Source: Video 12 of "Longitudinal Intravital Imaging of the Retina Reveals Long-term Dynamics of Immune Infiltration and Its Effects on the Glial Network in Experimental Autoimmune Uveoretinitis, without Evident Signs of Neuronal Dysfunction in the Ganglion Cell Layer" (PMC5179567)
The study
The authors built a two-photon microscopy setup to image the retina of living, anaesthetised mice repeatedly over weeks. They use it to follow immune cells, glia and neuronal calcium in experimental autoimmune uveoretinitis (EAU), an eye inflammation induced by immunising mice with a retinal protein peptide (IRBP 1-20).

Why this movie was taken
It is part of the repeated calcium imaging. It shows the retina of a CerTN L15 mouse with EAU, 28 days after immunisation (peak of disease). Mainly retinal ganglion cells express TN L15, a slow FRET calcium sensor (Cerulean donor, Citrine acceptor) that reports lasting rather than rapid calcium changes. The caption describes FRET ratio images; the ratio rises with calcium. The frames are in blue shades with no printed colour scale, so the exact colour coding is unsure. Single panel; volumes of 1,400 x 1,400 x 300 µm, one per minute, clock from 0 to 19 min. Scale bar 300 µm. In the paper's retinal autofluorescence images, blood vessels and the optic nerve head appear as dark shadows.

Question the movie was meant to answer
What is the neuronal calcium signal across the retina at this disease stage, and does it change during imaging?

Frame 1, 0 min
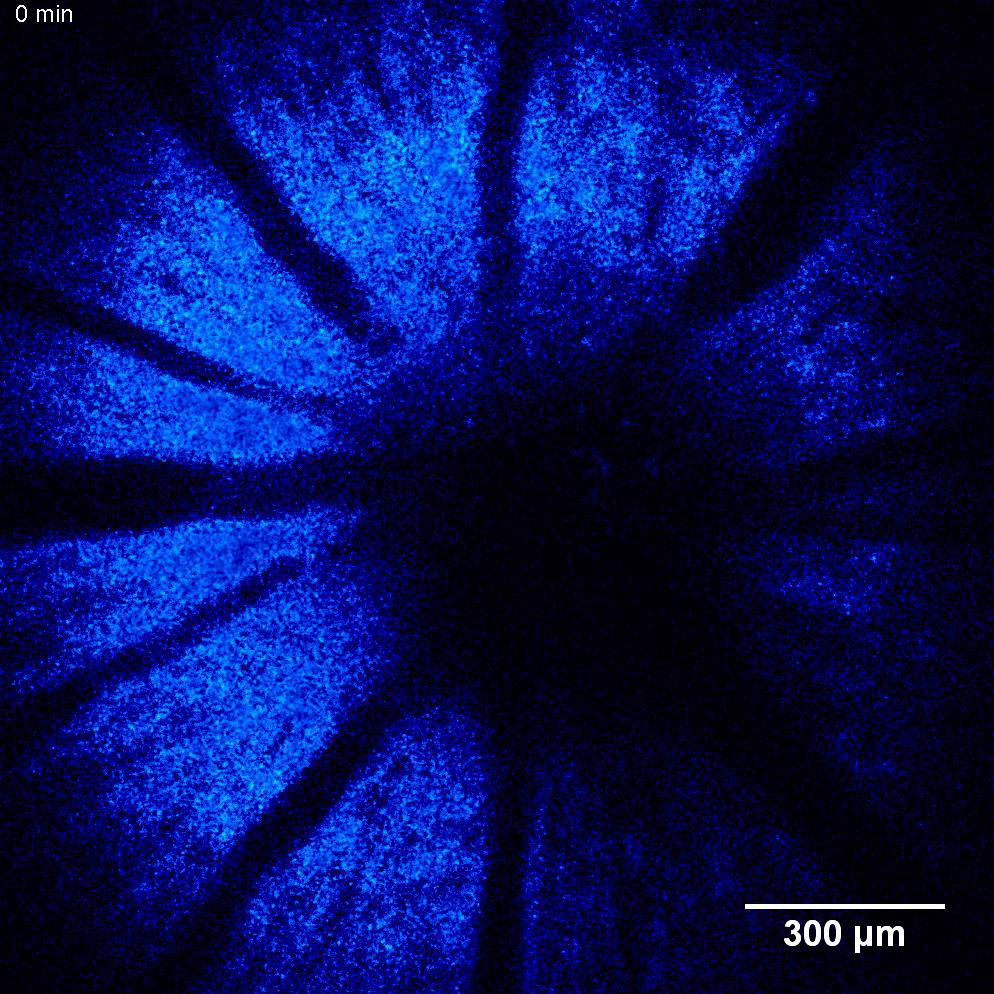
The ganglion cells on the inner surface of this living mouse retina are reporting calcium through TN L15, which their somata express as they gather visual output and send axons to the optic nerve head. Healthy neurons keep resting calcium low by pumping it out and storing it, and brief rises accompany firing. In the inflamed brain stem of EAE mice, neurons touched by immune cells carry local calcium above 1 µM, a level linked to partly reversible dysfunction [PMC3629055]. TN L15 is half-saturated near 1.2 µM [PMC3494685], so it suits such lasting loads better than small changes near rest.

Retinal vessels radiate from the nerve head as dark spokes, dividing the reporting tissue into wedges. The signal within the wedges is finely mottled but broadly even, with no isolated cells or clusters standing far above their neighbours, so this frame gives no sign of focal calcium overload. The dark centre and spokes look broad; disc swelling, vessel dilation or immune-cell cuffing could contribute in EAU, but shadowing alone could also explain this, and no immune cells are labelled.

One side of the retina is much dimmer. In the study's day-21 recording, whose vessel tree matches this one and so is probably the same eye, that side was among the brightest. Because vessel shadows also lower the displayed signal, it depends partly on how much light is collected, so tilt, focus or inflammatory haze may explain the dimness as readily as lower calcium or neuron loss over the week. Without a calibrated scale shared with healthy eyes, absolute calcium remains unknown.

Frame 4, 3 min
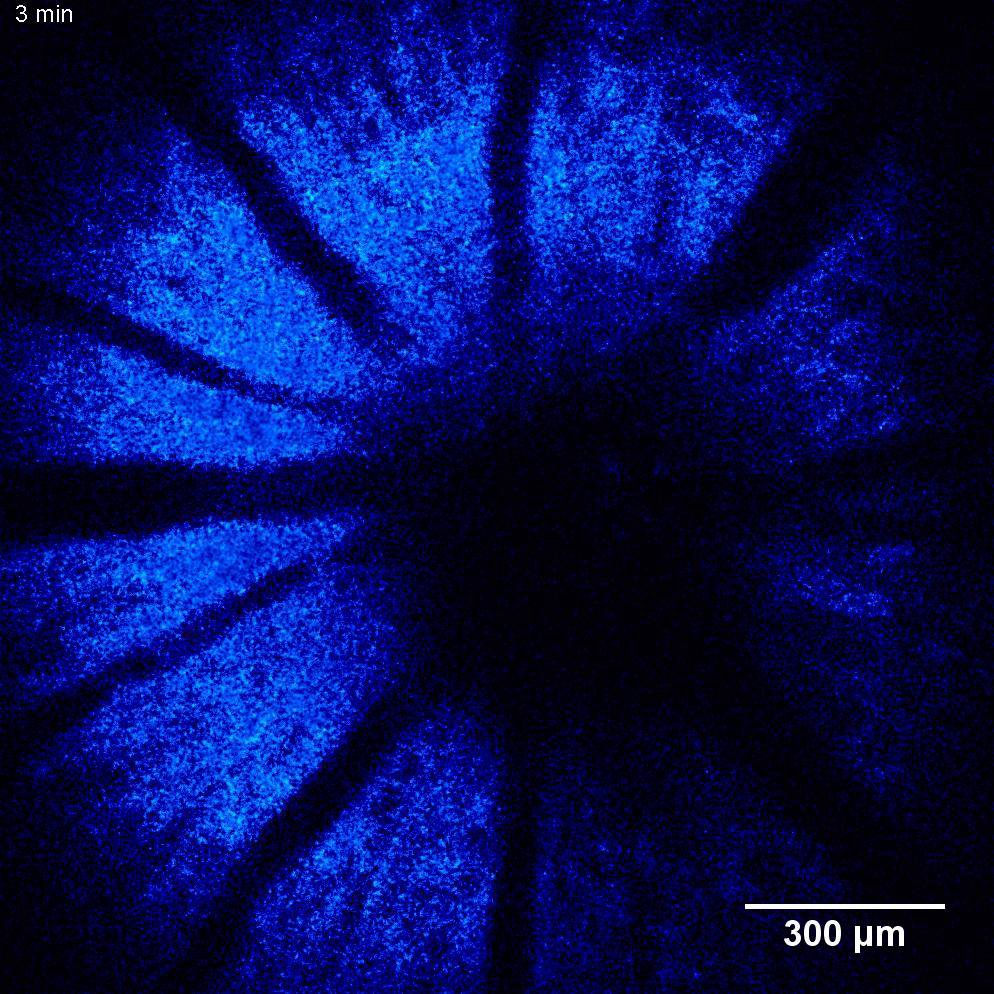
The ganglion cells in the best-imaged wedges are holding their calcium steady: over these three minutes their TN L15 signal changes by about 1% or less, and no cell or cluster emerges as a lasting hot spot. Leak and firing-driven entry are therefore probably balanced by pumping and storage, at whatever level this inflamed retina has settled.

A spreading depolarization, which travels at millimetres per minute in other retinas, should have raised calcium across much of this field within a volume or two, and nothing like that appears. Brief spike-related transients could still be missed by a slow sensor sampled once a minute, and in a patch the size of one cell even a rise of about a fifth would be lost in the speckle.

One wedge does change. The wedge bordering the dim side has already lost about an eighth of its signal, a little more each minute, while its neighbour across one vessel loses about 5%. Falling calcium is possible, but vessels and neurons also slide together by about 15 µm toward the dim side, so a slow turn of the eye that changes light collection is an equally simple cause at this point. The weak patches on the dim side keep their places, which does not separate poor light collection from neuron loss or lower calcium.

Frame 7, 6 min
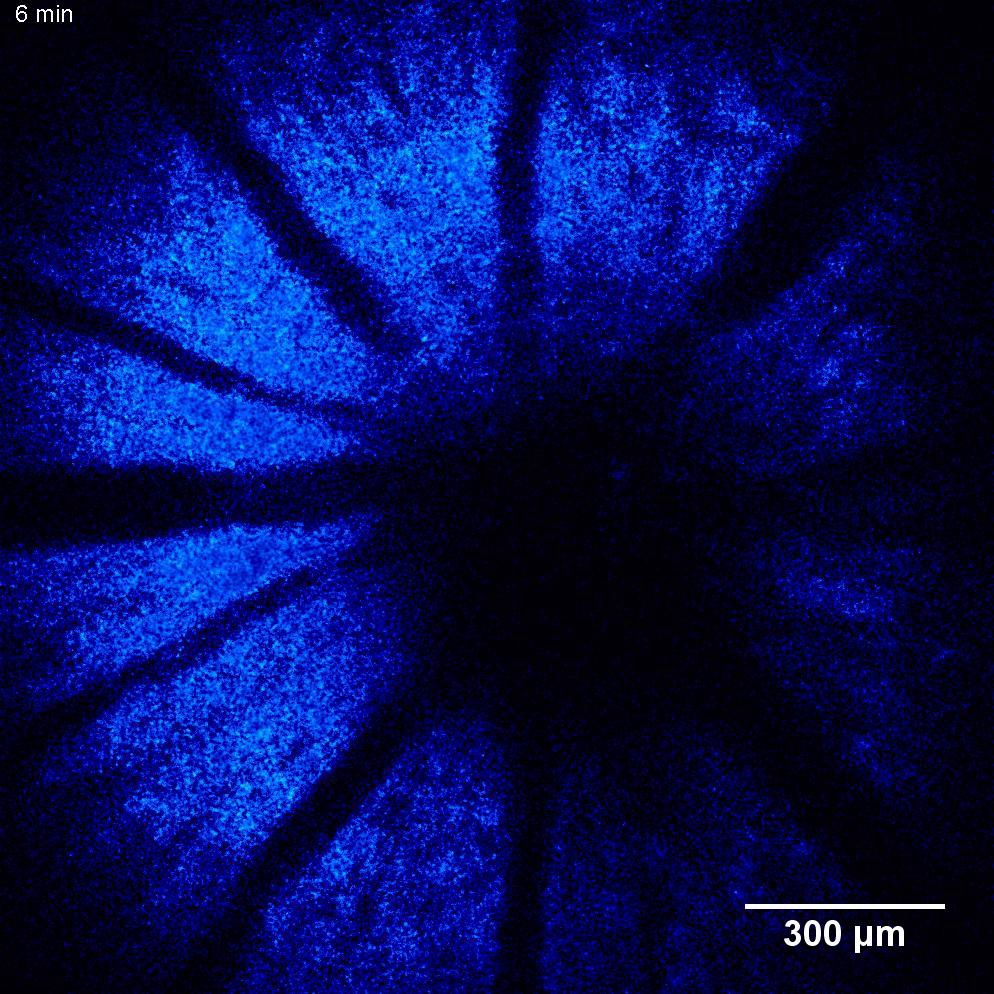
The ganglion cells in the best-imaged wedges still hold their slow calcium level: mid-wedge TN L15 signal is within about 3% of the start, and no cell or cluster flares up. If immune attack were tipping neurons into calcium overload one after another on this timescale, new high patches should appear and persist, and none do. Only the outer margins of these wedges brighten, by roughly 10-15% and up to 30% at the dimmest corner. They are the tissue that drift is carrying inward, toward the better-lit part of the field, so this is probably not a calcium rise.

The wedge bordering the dim side keeps weakening steadily and has now lost more than a quarter of its starting signal. The nearest dim-side wedge has lost about a fifth, and the wedges next in line about 7%. Falling calcium there, through less firing or stronger extrusion, is possible. However, vessels and neurons have drifted together by another 15 µm toward the dim side, and the weakening has no advancing front, so a change in eye position or focus is the likelier cause. Bleaching of the sensor should not spare the best wedges so completely. Steadiness still does not mean health, since chronically raised calcium could look equally flat.

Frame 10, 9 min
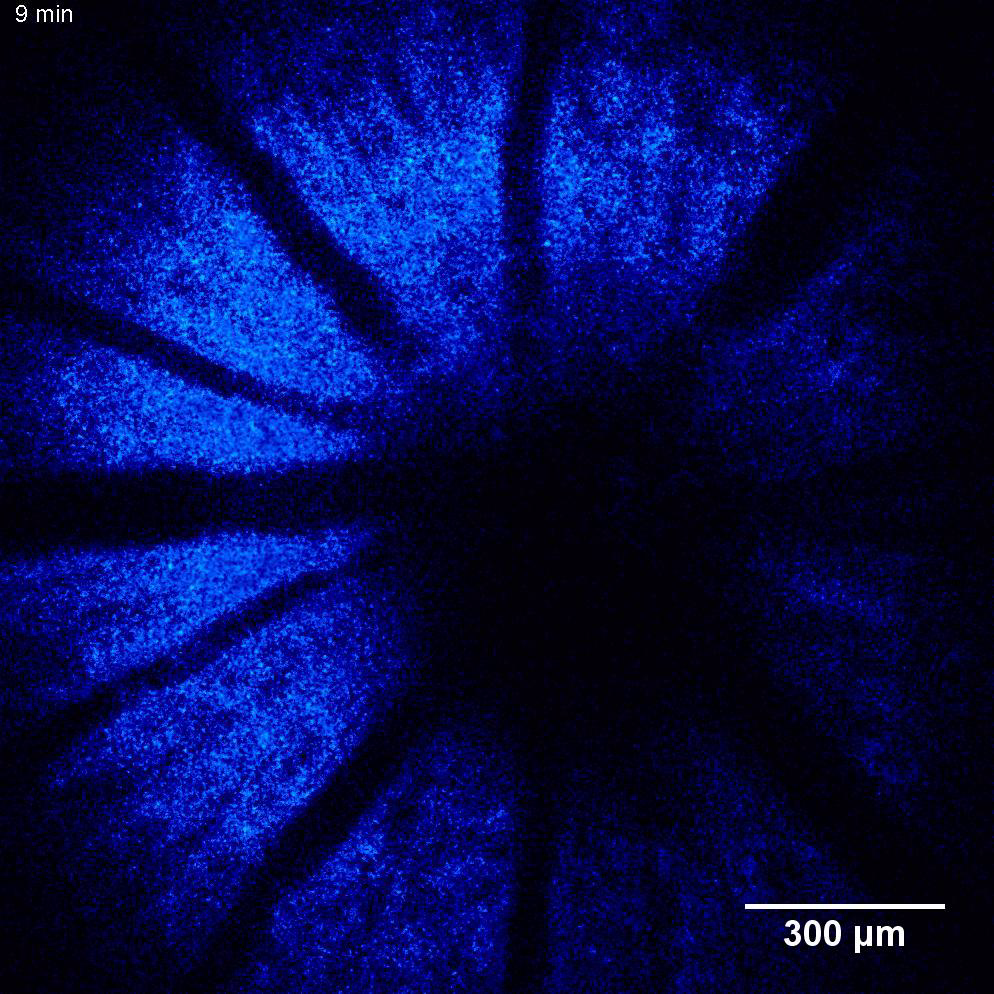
The ganglion cells in the best-imaged wedges still hold most of their slow TN L15 signal, now about 1-9% below the start, with no persistent hot spot and no travelling wave. Elsewhere the loss is no longer mild. The wedge bordering the dim side has fallen to about half its starting signal, the upper dim wedge to about 60%, and the wedges next in line by about a fifth, with the steepest step between 7 and 8 min.

If dimmer means a lower ratio, this is the opposite of what failing neurons should show: poor perfusion or immune injury would starve the calcium pumps and raise calcium. Falling calcium is also a weak explanation for so large a loss. TN L15 is half-saturated near 1.2 µM [PMC3494685], and neurons away from immune cells in inflamed brain stem sit near 0.1-0.2 µM [PMC3629055], close to the sensor's floor, so only cells that began with raised calcium would have far to fall. The fading grades across vessel boundaries while the patches and vessels keep their layout. That fits a slow loss of collected light, probably from eye tilt, focus drift or changing corneal clarity, although a regional fall in calcium cannot be excluded.

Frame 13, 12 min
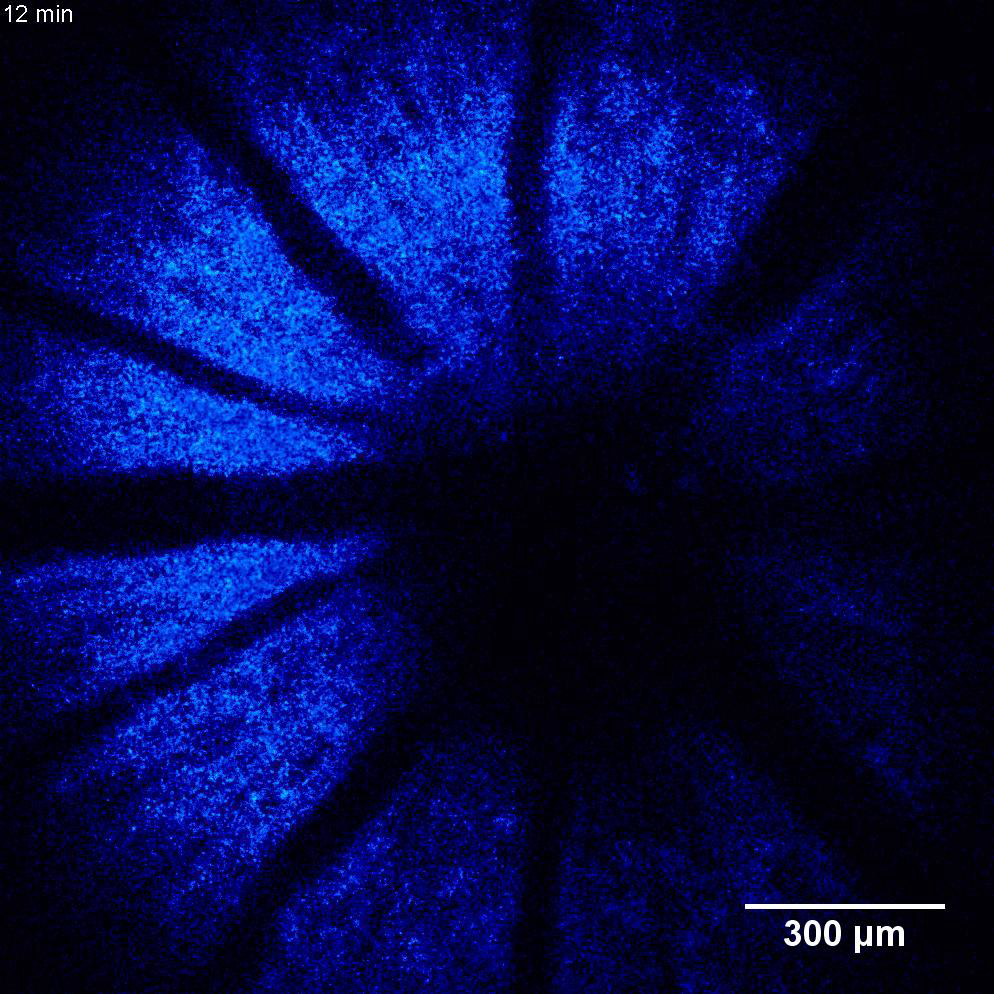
The ganglion cells in the brightest sectors still hold their slow calcium level. TN L15 signal there changes by no more than about 2% since 9 min, and no cell or cluster rises and stays high. That makes 12 minutes without a wave or a progressive overload, so any calcium burden this inflamed retina carries is probably stable over minutes. Disease-driven changes that build over hours or days would not show here.

The weakening continues in the wedge bordering the dim side, now near 40% of its start, and in the wedge beyond it, now down by more than a quarter. It comes as vessels and neurons shift together by another 10-15 µm toward the dim side, while patches and vessels keep their arrangement. Part of the faintest dim-side wedge has instead risen by about a third since the start, from a very low level. Opposite changes within one dim region fit a shifting light path better than neurons silencing or dying, though they do not prove it.

The broadest vessel spoke looks wider, by about 20 µm near the disc, but its borders are fading too, so this is not secure evidence of dilation. A few very faint spots in the dark nerve head, present since the first frame at about the same level, could be disc tissue or autofluorescent cells; they are too weak to read as a calcium rise.

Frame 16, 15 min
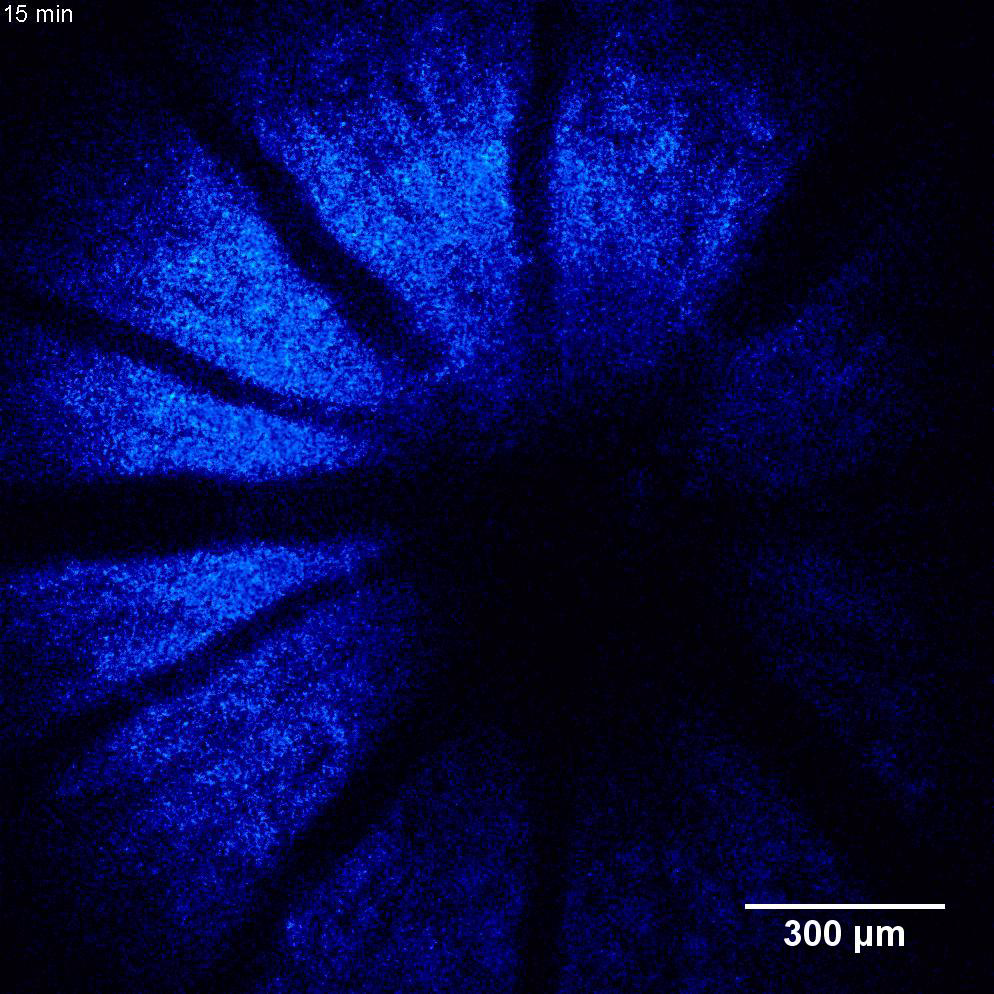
The ganglion cells in the best-imaged sectors keep most of their slow TN L15 signal through 15 minutes, now about 5-12% below the start, and still no wave crosses the tissue and no cell or cluster climbs and stays high.

The wedge across one vessel from the bordering wedge fades faster now, from about 72% to 59% of its starting signal, continuing a slope that began in the first minutes. The bordering wedge itself is down to about 30%. Cells tipping into calcium overload would raise the ratio, so if dimmer means lower calcium, this is not that. Death of a whole sector within minutes is also unlikely without local swelling or disruption, and the vessel borders stay intact.

Within the fading wedge, the fine texture persists from volume to volume, so much the same cells are probably being sampled. One or two small patches hold nearly their earlier signal while the mottle around them dims. A uniform loss of light would dim them in proportion, so a depth-dependent loss is probable, with these cells still near focus. They could also be neurons keeping more calcium than their neighbours, or bright autofluorescent cells. A regional drop in calcium remains possible, since donor and acceptor signals are not shown separately.

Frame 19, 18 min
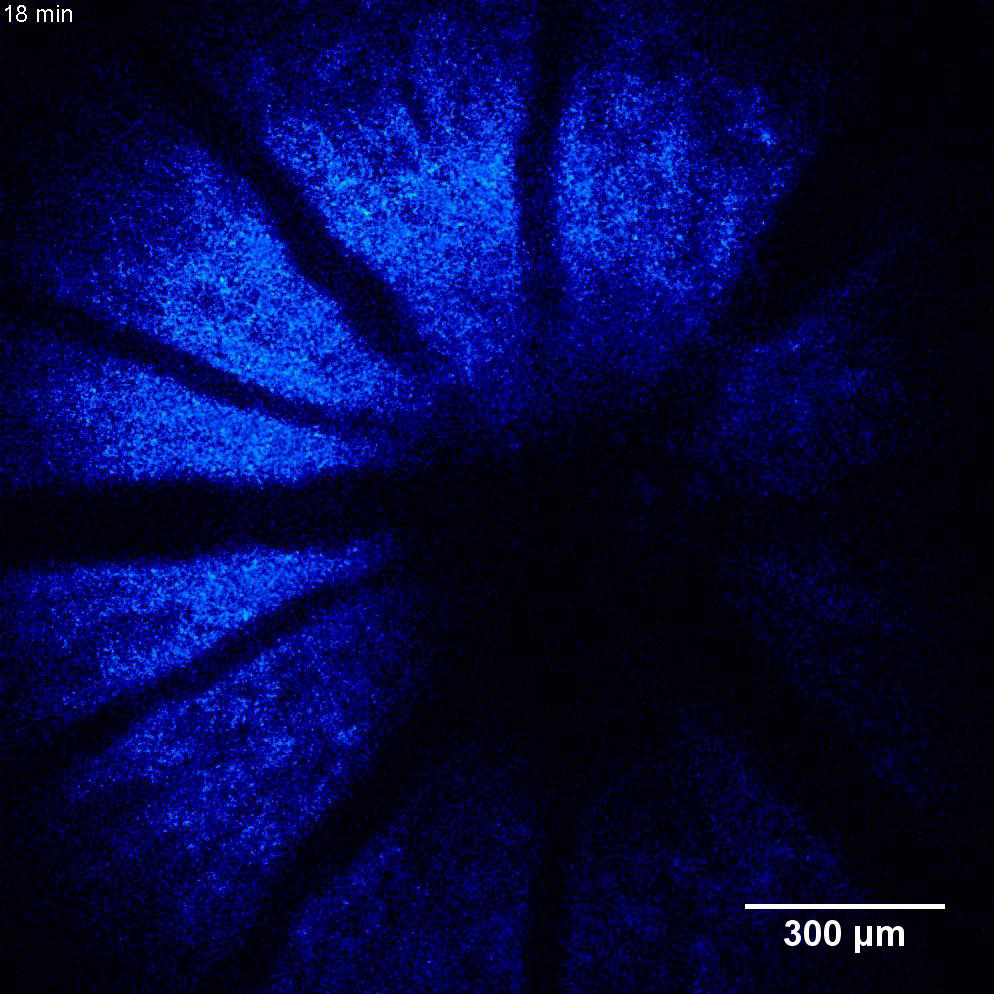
The ganglion cells in the best-imaged sectors end this interval near the slow TN L15 level they began with, about 5-14% lower. After 18 minutes, this retina has shown no calcium wave and no progressive overload. If immune attack has raised calcium here, the burden is probably a standing one, maintained by balanced entry and extrusion.

The wedge bordering the dim side is now below a quarter of its starting signal, and the wedge across one vessel from it is at half. In this second wedge a few patches roughly 20-35 µm across, wide for single somata and so perhaps small cell clusters, stand out most at 17 min. They get there by lasting rather than rising: the strongest one has kept nearly the same absolute signal since the start while the mottle around it faded, and by 18 min it has begun to dim. They stay no brighter than cells in neighbouring wedges, so this does not look like individual neurons loading calcium.

All the tissue shifts another 10 µm toward the dim side with vessels intact, which again fits a slow change of eye position or imaged depth. Neurons that keep more calcium than their neighbours would look similar, however.

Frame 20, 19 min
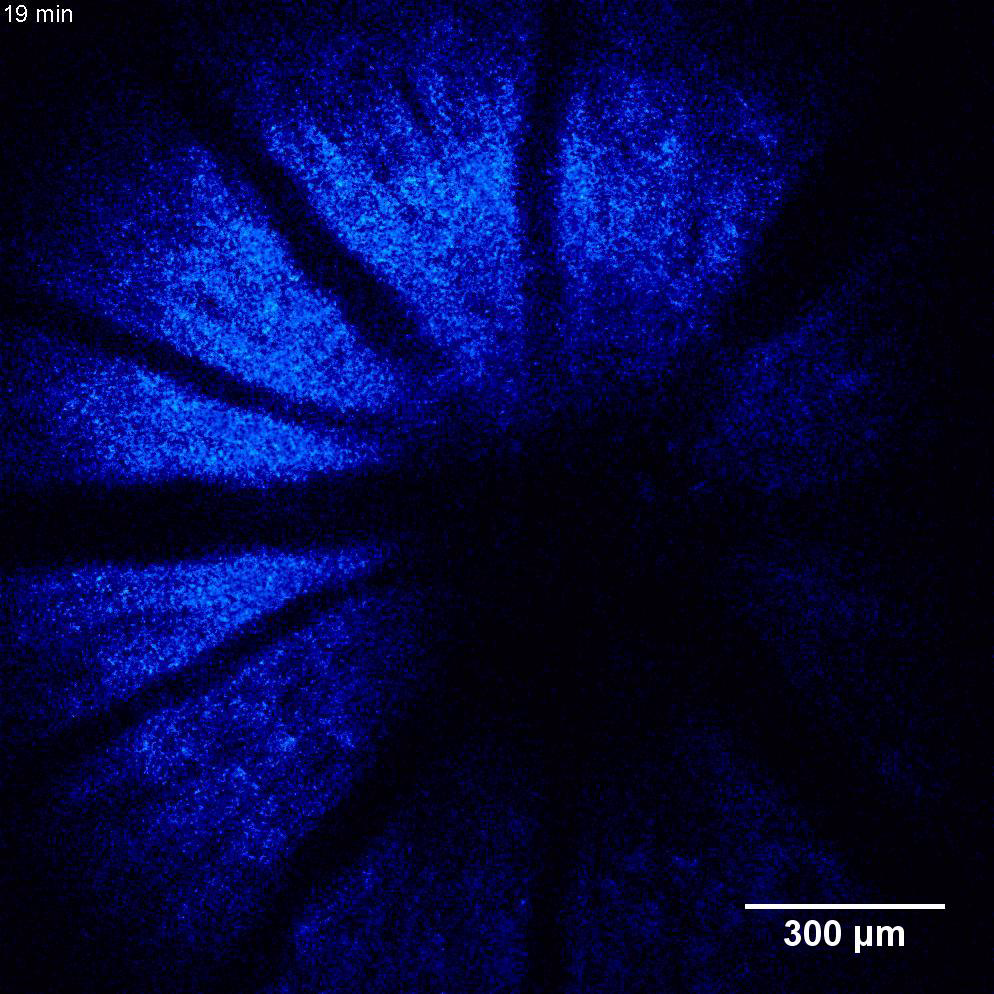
The ganglion cells finish the recording with no wave and no spreading overload. In the best-imaged sectors they keep about 85-95% of the TN L15 signal they began with. One more minute brings no event there, so this retina at peak disease probably holds its calcium balance over minutes. Whether that balance sits at a healthy or a raised level cannot be read without a calibrated scale.

In the wedge across one vessel from the bordering wedge, the general mottle thins slightly further, to a little under half its starting signal. Several of the 20-35 µm patches keep their places and do not exceed the cells of neighbouring wedges; the one that was strongest at 17 min dims further. If these are small clusters of somata, they are not loading calcium progressively.

The wedge bordering the dim side ends at about a fifth of its start. Neurons resting near the sensor's floor could hardly produce so deep a fall by lowering calcium, and the same minutes have carried the whole retina about 70 µm toward the dim side. The regional fading is therefore more likely optical than neuronal, though a local fall in calcium is not excluded.

